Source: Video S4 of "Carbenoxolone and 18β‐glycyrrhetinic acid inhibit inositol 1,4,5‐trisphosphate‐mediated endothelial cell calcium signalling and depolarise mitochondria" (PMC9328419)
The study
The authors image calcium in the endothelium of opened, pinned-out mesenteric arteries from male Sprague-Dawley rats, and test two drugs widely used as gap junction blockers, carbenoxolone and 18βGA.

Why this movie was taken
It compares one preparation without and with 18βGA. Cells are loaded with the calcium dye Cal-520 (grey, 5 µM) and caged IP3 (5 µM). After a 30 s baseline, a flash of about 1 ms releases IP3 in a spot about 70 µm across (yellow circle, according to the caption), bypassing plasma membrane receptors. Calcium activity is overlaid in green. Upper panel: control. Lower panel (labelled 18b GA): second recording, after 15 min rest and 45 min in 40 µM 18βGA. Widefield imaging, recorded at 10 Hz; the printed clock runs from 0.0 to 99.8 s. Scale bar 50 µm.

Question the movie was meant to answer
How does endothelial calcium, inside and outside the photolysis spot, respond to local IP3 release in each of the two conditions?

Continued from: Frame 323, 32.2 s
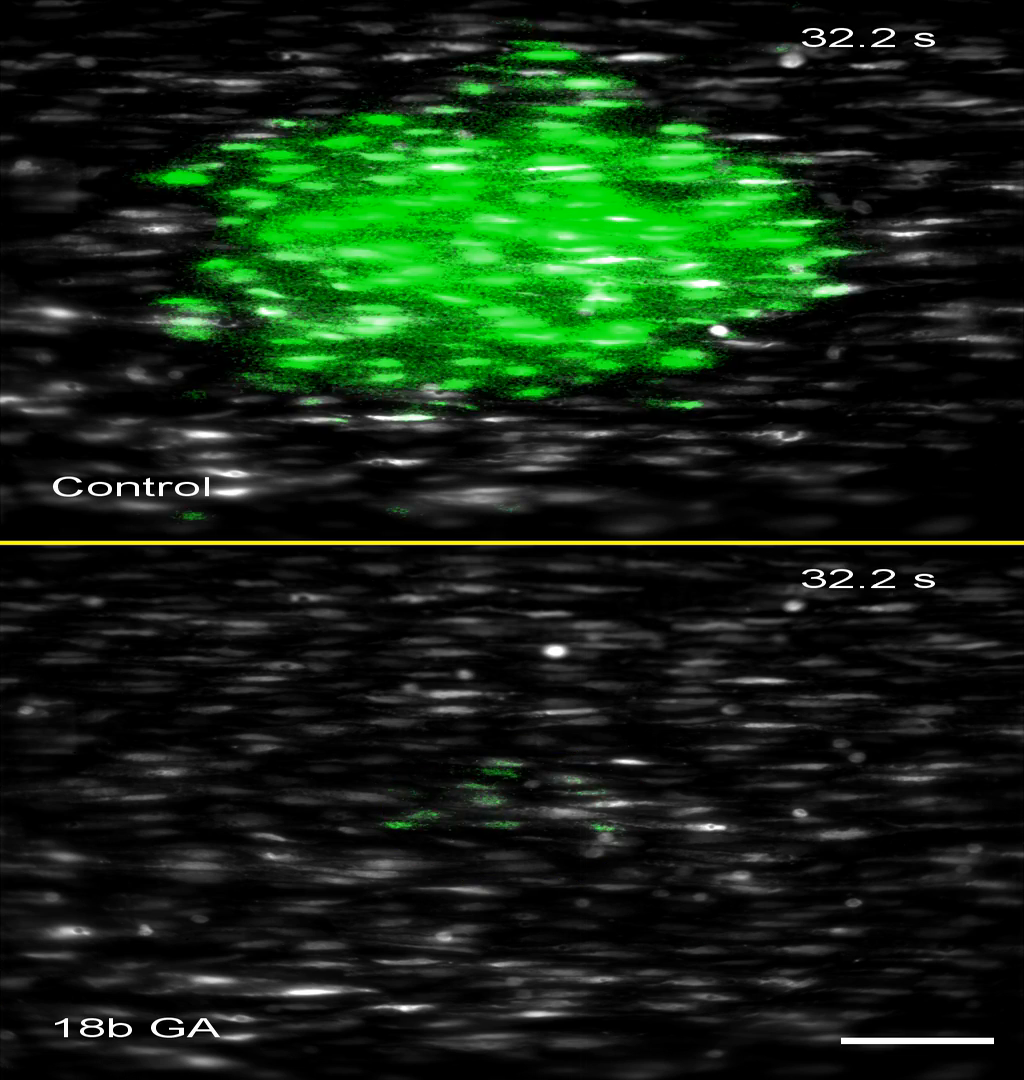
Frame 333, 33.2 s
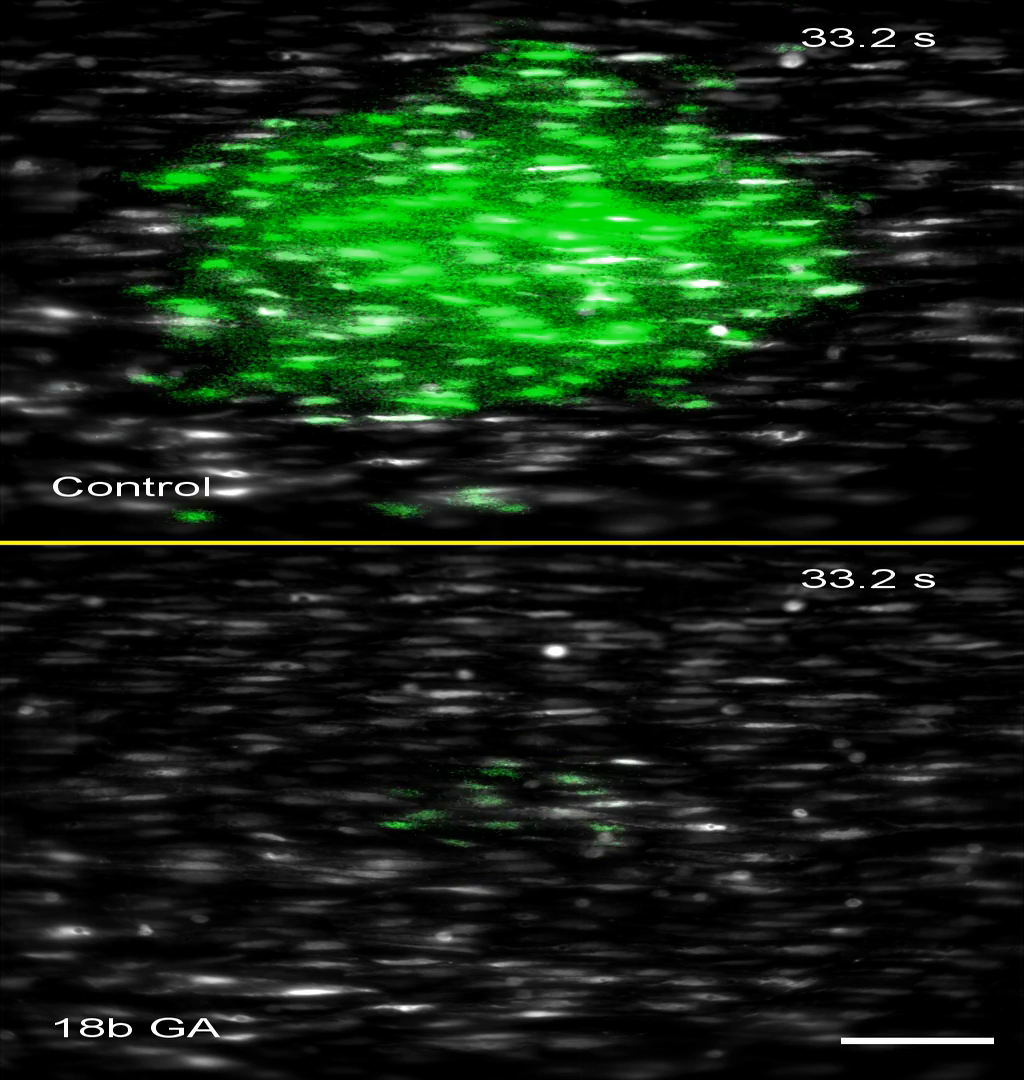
Recovery in the control sheet now begins behind a front that is still recruiting. Over this second cells join at the ends and along both flanks, taking the mean radius of the active area from about 103 to 110 µm. Behind it, the overlay thins between the brightest cells: it falls by about 7% in the photolysis spot and by nearly twice that 15–35 µm beyond its edge. Pumps are probably starting to outpace release where IP3 was lower, whereas the directly loaded cells have enough IP3 to sustain release longer.

Far beyond one flank, the faint cells strengthen steadily, and by 33.0 s another lights up between two of them, still separated from the front by quiet rows. This gradual clustered rise could be spontaneous activity shared locally or a late response to trace IP3; the frames cannot decide.

In 18βGA, the weak response persists, with a few more flecks in or at the edge of the spot and none clearly beyond. Three seconds after the flash, release remains strongly reduced rather than merely delayed.

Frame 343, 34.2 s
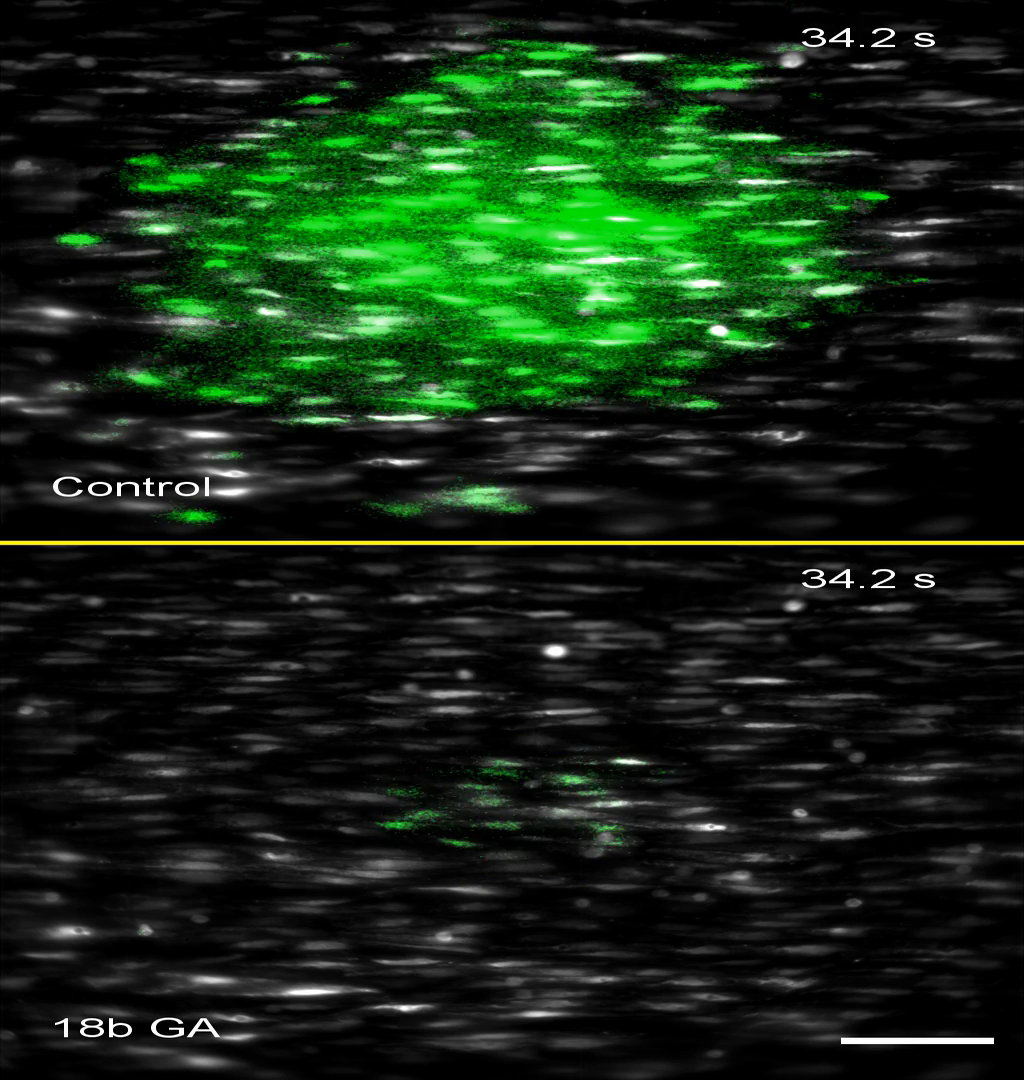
Recruitment of control cells continues, with the mean radius of the active area reaching about 115 µm. Over this second, separate cells switch on around both ends and the upper flank. One lies about 20 µm beyond one end, appearing as a faint fleck at 33.6 s and clearly active by 34.0 s. Cells starting about 4 s after the flash suggest IP3 lingering or building up near threshold, perhaps remade locally as the signal passes from cell to cell, though slow responses to stray uncaging or spontaneous release remain possible. Behind them, activity thins further toward the periphery, while the directly loaded cells dim only a little and remain strongly active.

In the distant group, one cell weakens as its neighbour strengthens, so each probably runs its own release and clearance. A faint fleck also appears in the quiet rows between this group and the front, too weak to show a link.

In 18βGA, the weak response persists with little growth. It stays in or near the spot, with no convincing spread.

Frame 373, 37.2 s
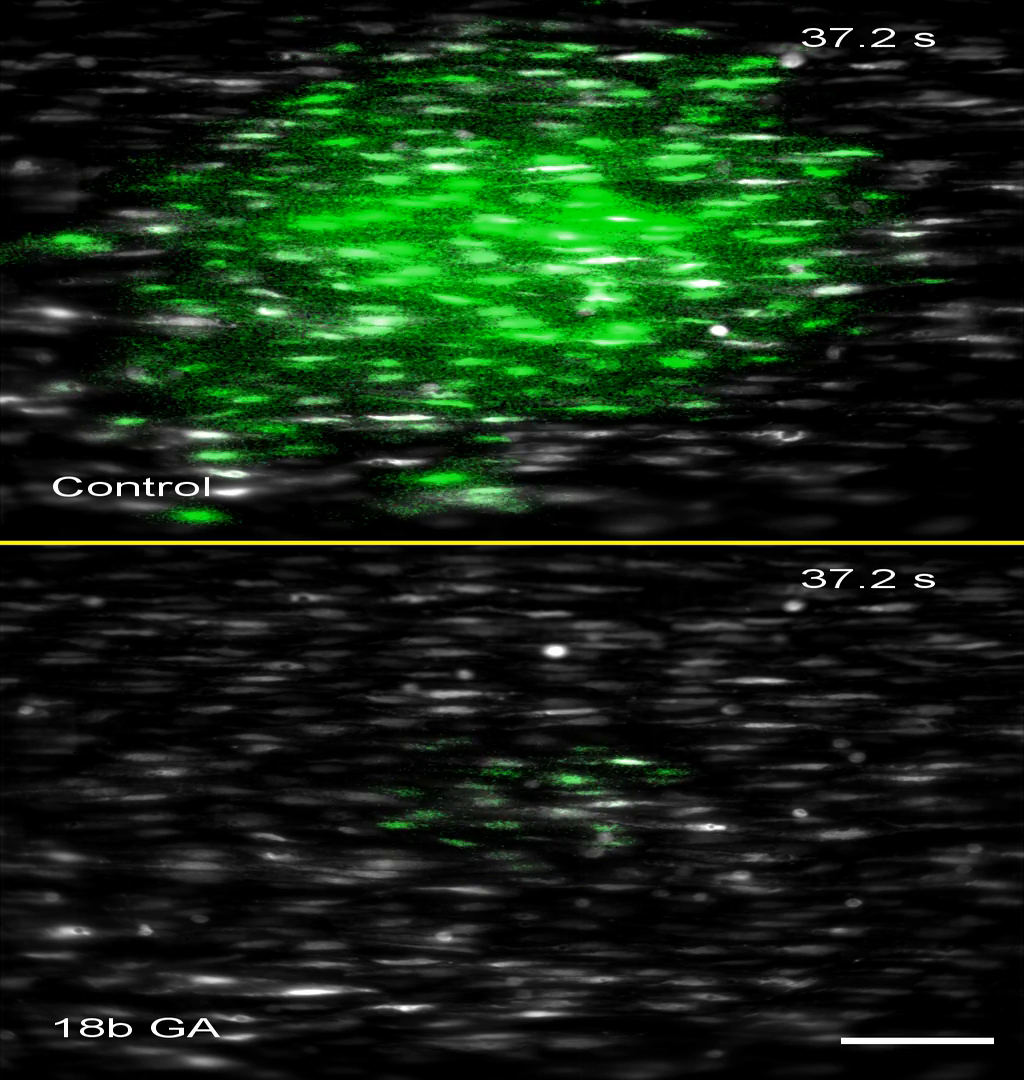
Control cells around the photolysis spot are firing a second time. Between 60 and 80 µm from the spot's centre, activity had dropped by about a fifth by 34.8 s and climbs again by 37.2 s, while the directly loaded cells stay high and show no such dip. A dip and recovery over a few seconds looks like repeated store release at intermediate IP3, whereas a large IP3 supply would keep release continuous. At the margin some early cells fade as fresh ones light up beyond one end and along both flanks, so spread and clearance overlap.

The quiet rows below are partly filling. A cell just outside the front switches on by about 35.2 s, the earlier fleck strengthens, and a cell beside the distant group becomes bright by 36.8 s. Late, near-threshold IP3 could explain the first; but the distant group fired before the cells between, so local or spontaneous release there remains possible.

In 18βGA, the weak response approaches its fullest, yet covers less than a tenth of the spot. New faint cells appear at or just beyond the spot's upper edge, within about 10 µm. They could be late responders or very limited spread.

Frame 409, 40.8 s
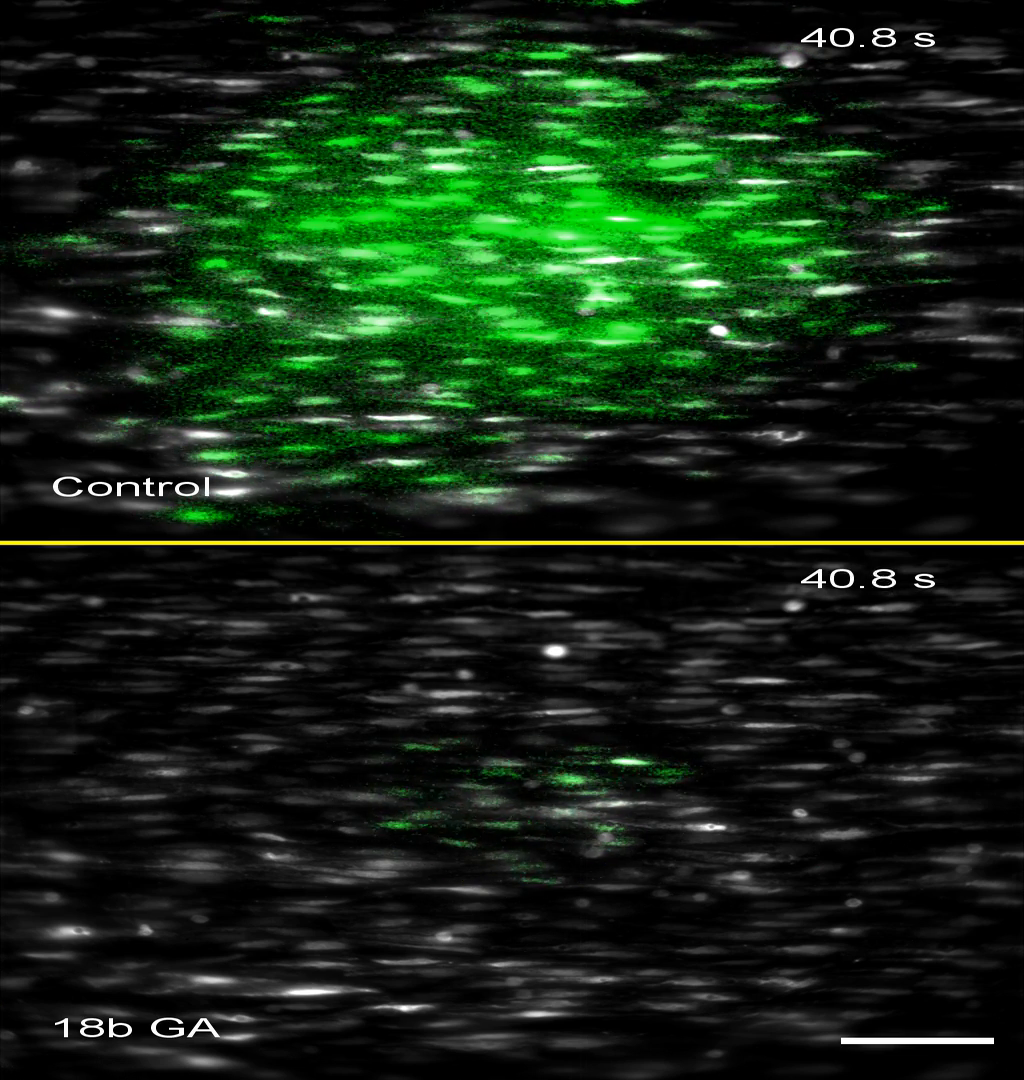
The second burst around the spot peaks near 38–39 s and then fades, and with it the control response reaches its greatest extent, a mean radius of about 121 µm, before it begins to shrink. Many cells 35–85 µm beyond the spot's edge have now dipped and fired again, so they are pulsing rather than simply holding calcium up. The photolysed cells show no such pulsing; their activity stays high 10 s after the flash but has slipped by about a tenth since 37.2 s. A bright cell beyond one end has nearly faded by 40.8 s. Fresh cells still light up beyond the opposite end, one clearly active by 39.0 s, and a few at the far upper flank.

Below, several cells in the formerly quiet rows switch on as two neighbours in the distant group weaken. Late, near-threshold IP3 could explain this infilling, but so could local spread from that group, or spontaneous release.

In 18βGA, the response inside the spot has levelled off. A cell just beyond the upper edge strengthens and another appears at the lower edge, so the response reaches a few µm past the spot; so small an extension says little about coupling.

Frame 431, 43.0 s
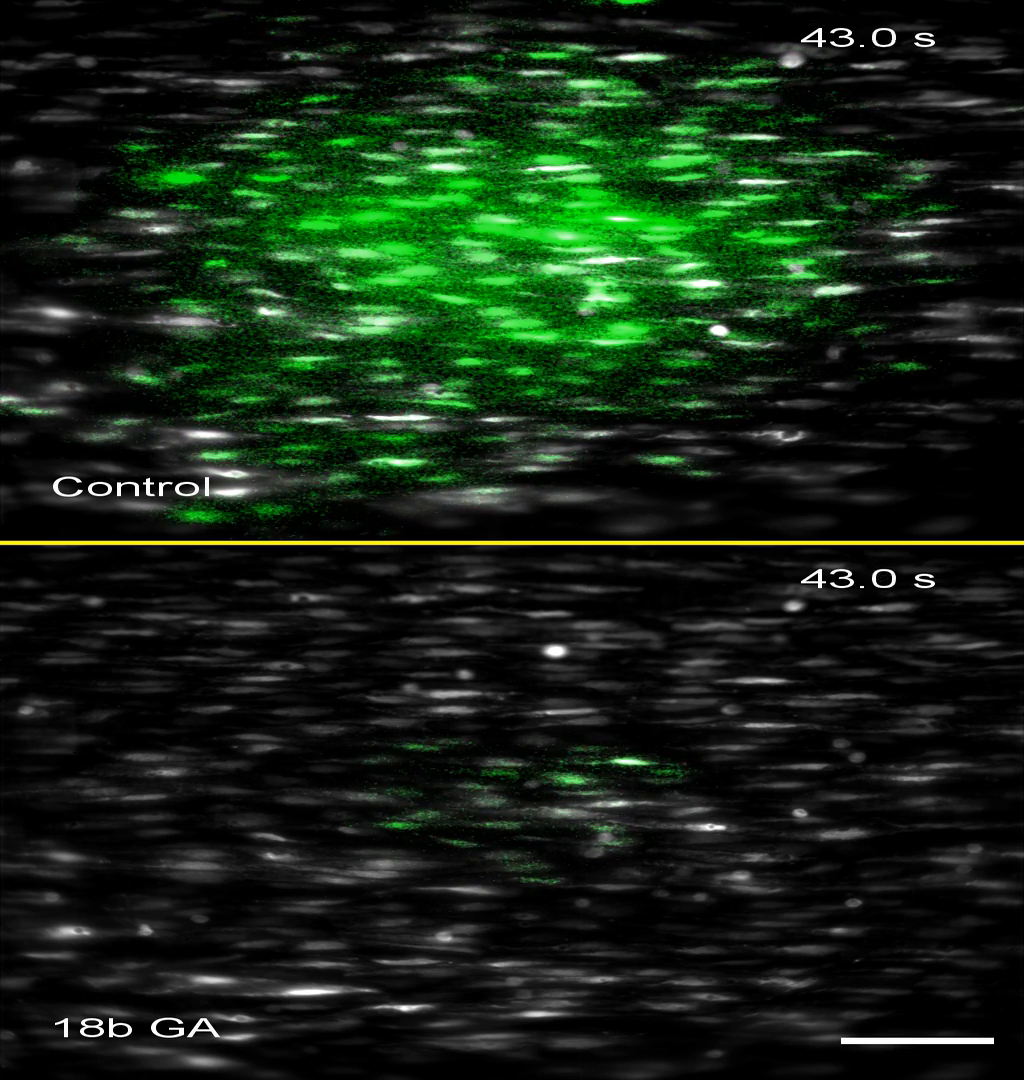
Control cells at the margin keep firing independently about 12 s after the flash, while clearance continues around them. One cell near an end of the active area goes from moderately to strongly active between about 41.2 and 42.0 s, as a nearby cell that was bright at 40.8 s fades. A rise within about a second, so late, looks like regenerative store release once a threshold is crossed, rather than calcium seeping in. What pushes the cell over is unclear: lingering or newly made IP3, or spontaneous release.

The overlay thins further across the outer area, and the photolysed cells are declining too, by about 8% in these 2 s. Calcium is therefore being cleared in the spot as well, although these cells remain the most active, consistent with their larger IP3 supply. In the lower rows, a cell beside the distant group and another farther along the sheet become active, so turnover continues there too.

In 18βGA, activity inside the spot is almost unchanged, while another faint cell emerges just beyond its upper edge: low, sustained release with at most a few µm of late extension.

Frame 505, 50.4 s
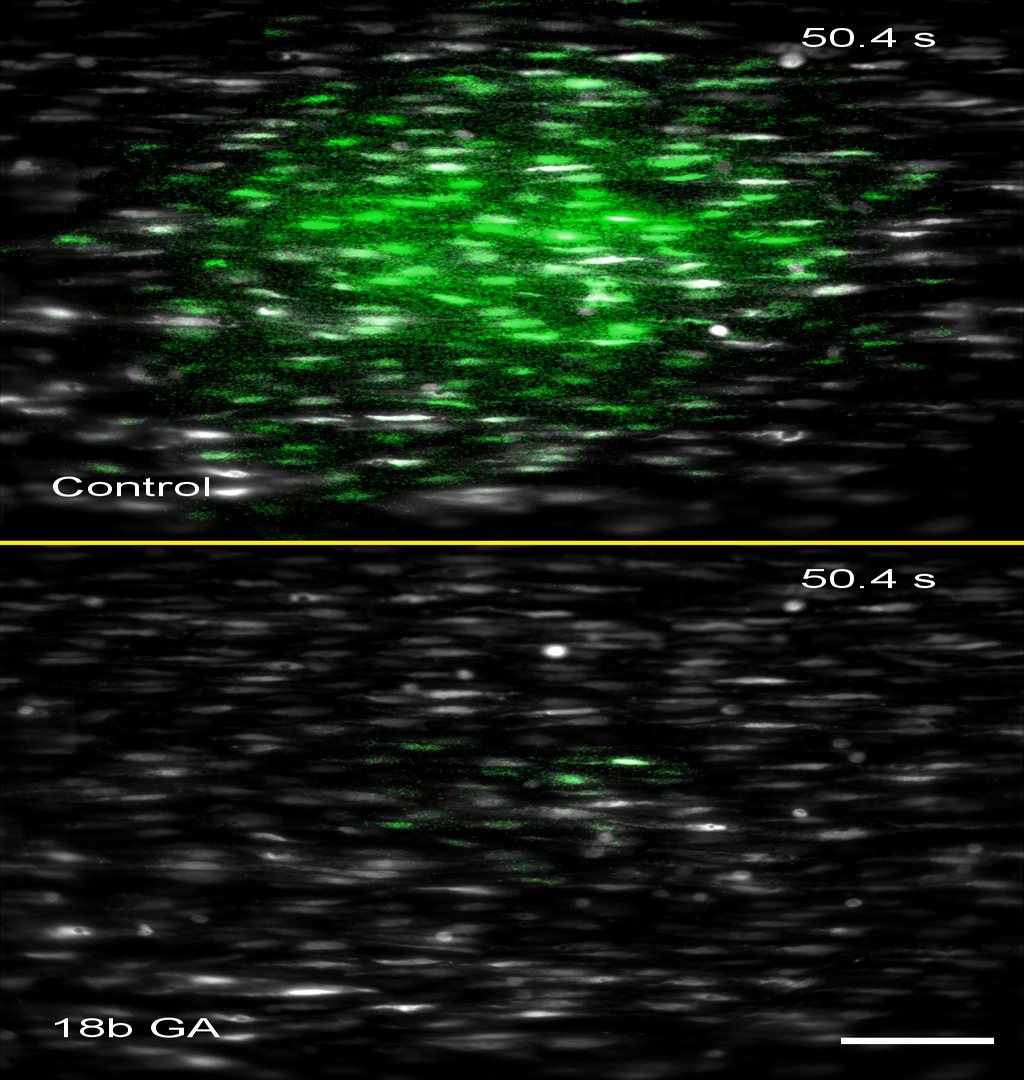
Clearance continues throughout the control response, including the photolysis spot. The directly loaded cells remain the most active 20 s after the flash, but their overlay has fallen by about a tenth since 43.0 s and by more than a third from its early peak, and individual cells stand out again, as expected if IP3 is being broken down and pumps are gaining on release. Some of the earlier filled-in look was probably widefield blur from strongly active cells.

At the margin, release is brief and staggered. The cell near one end that fired at about 42 s is weaker at 44.2 s, down to half by 45.6 s and low by 50.4 s, a pulse of several seconds. Another cell farther out on that side peaks around 47–48 s, then weakens. In the lower rows, one cell fades as its neighbour peaks near 45 s and subsides. On the upper flank a cell that had dimmed by 46 s fires again near 50 s, so some of these cells pulse repeatedly.

In 18βGA, cells inside the spot fade, most to about half, whereas the late cells just beyond its upper edge hold or strengthen. No new cells join.

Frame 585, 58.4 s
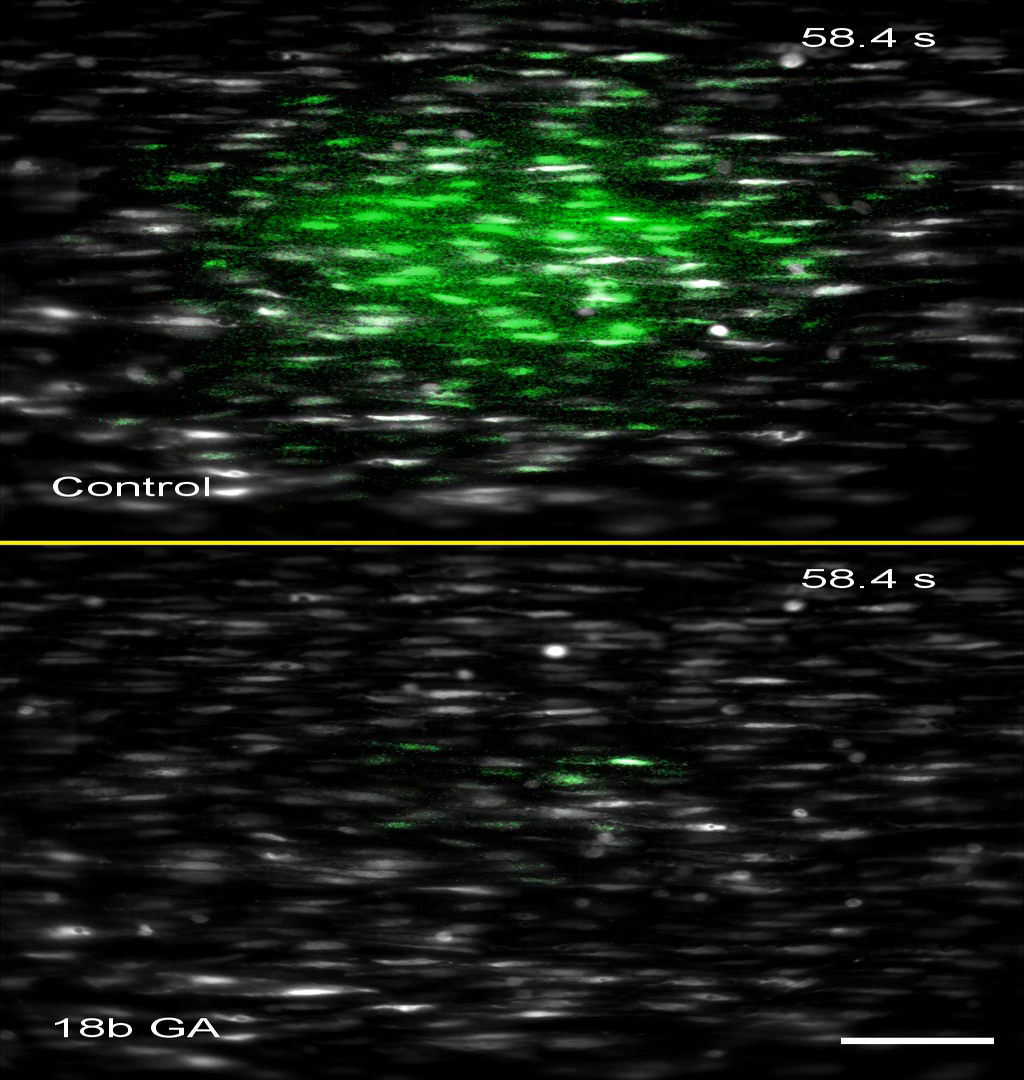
Clearance is drawing the control response back toward the photolysed cells. The outer overlay thins further over these 8 s, and most of the distant group in the lower rows, including cells beyond them, falls quiet or nearly so. Cells in the spot remain the most active 28 s after the flash, with only a modest decline that is levelling off. Such persistence may need more than leftover IP3: calcium entry triggered by emptied stores, or calcium-stimulated IP3 production, could help sustain it, but this movie does not test either.

The margin still pulses. The cell near one end that fired at about 42 s fires again, rising after 51.6 s, peaking at 54.4–55.6 s and falling back by 58.4 s, about 13 s after its first pulse; a cell at the lower edge is bright from about 53 to 56 s, then weakens. A repeat in the same cell fits refilling of its stores and a lingering IP3 drive better than one chance event. Neighbours do not follow in sequence, so each cell probably keeps its own rhythm.

In 18βGA, responders inside the spot dim further, while the late cells at or just beyond its upper edge persist, without new spread.

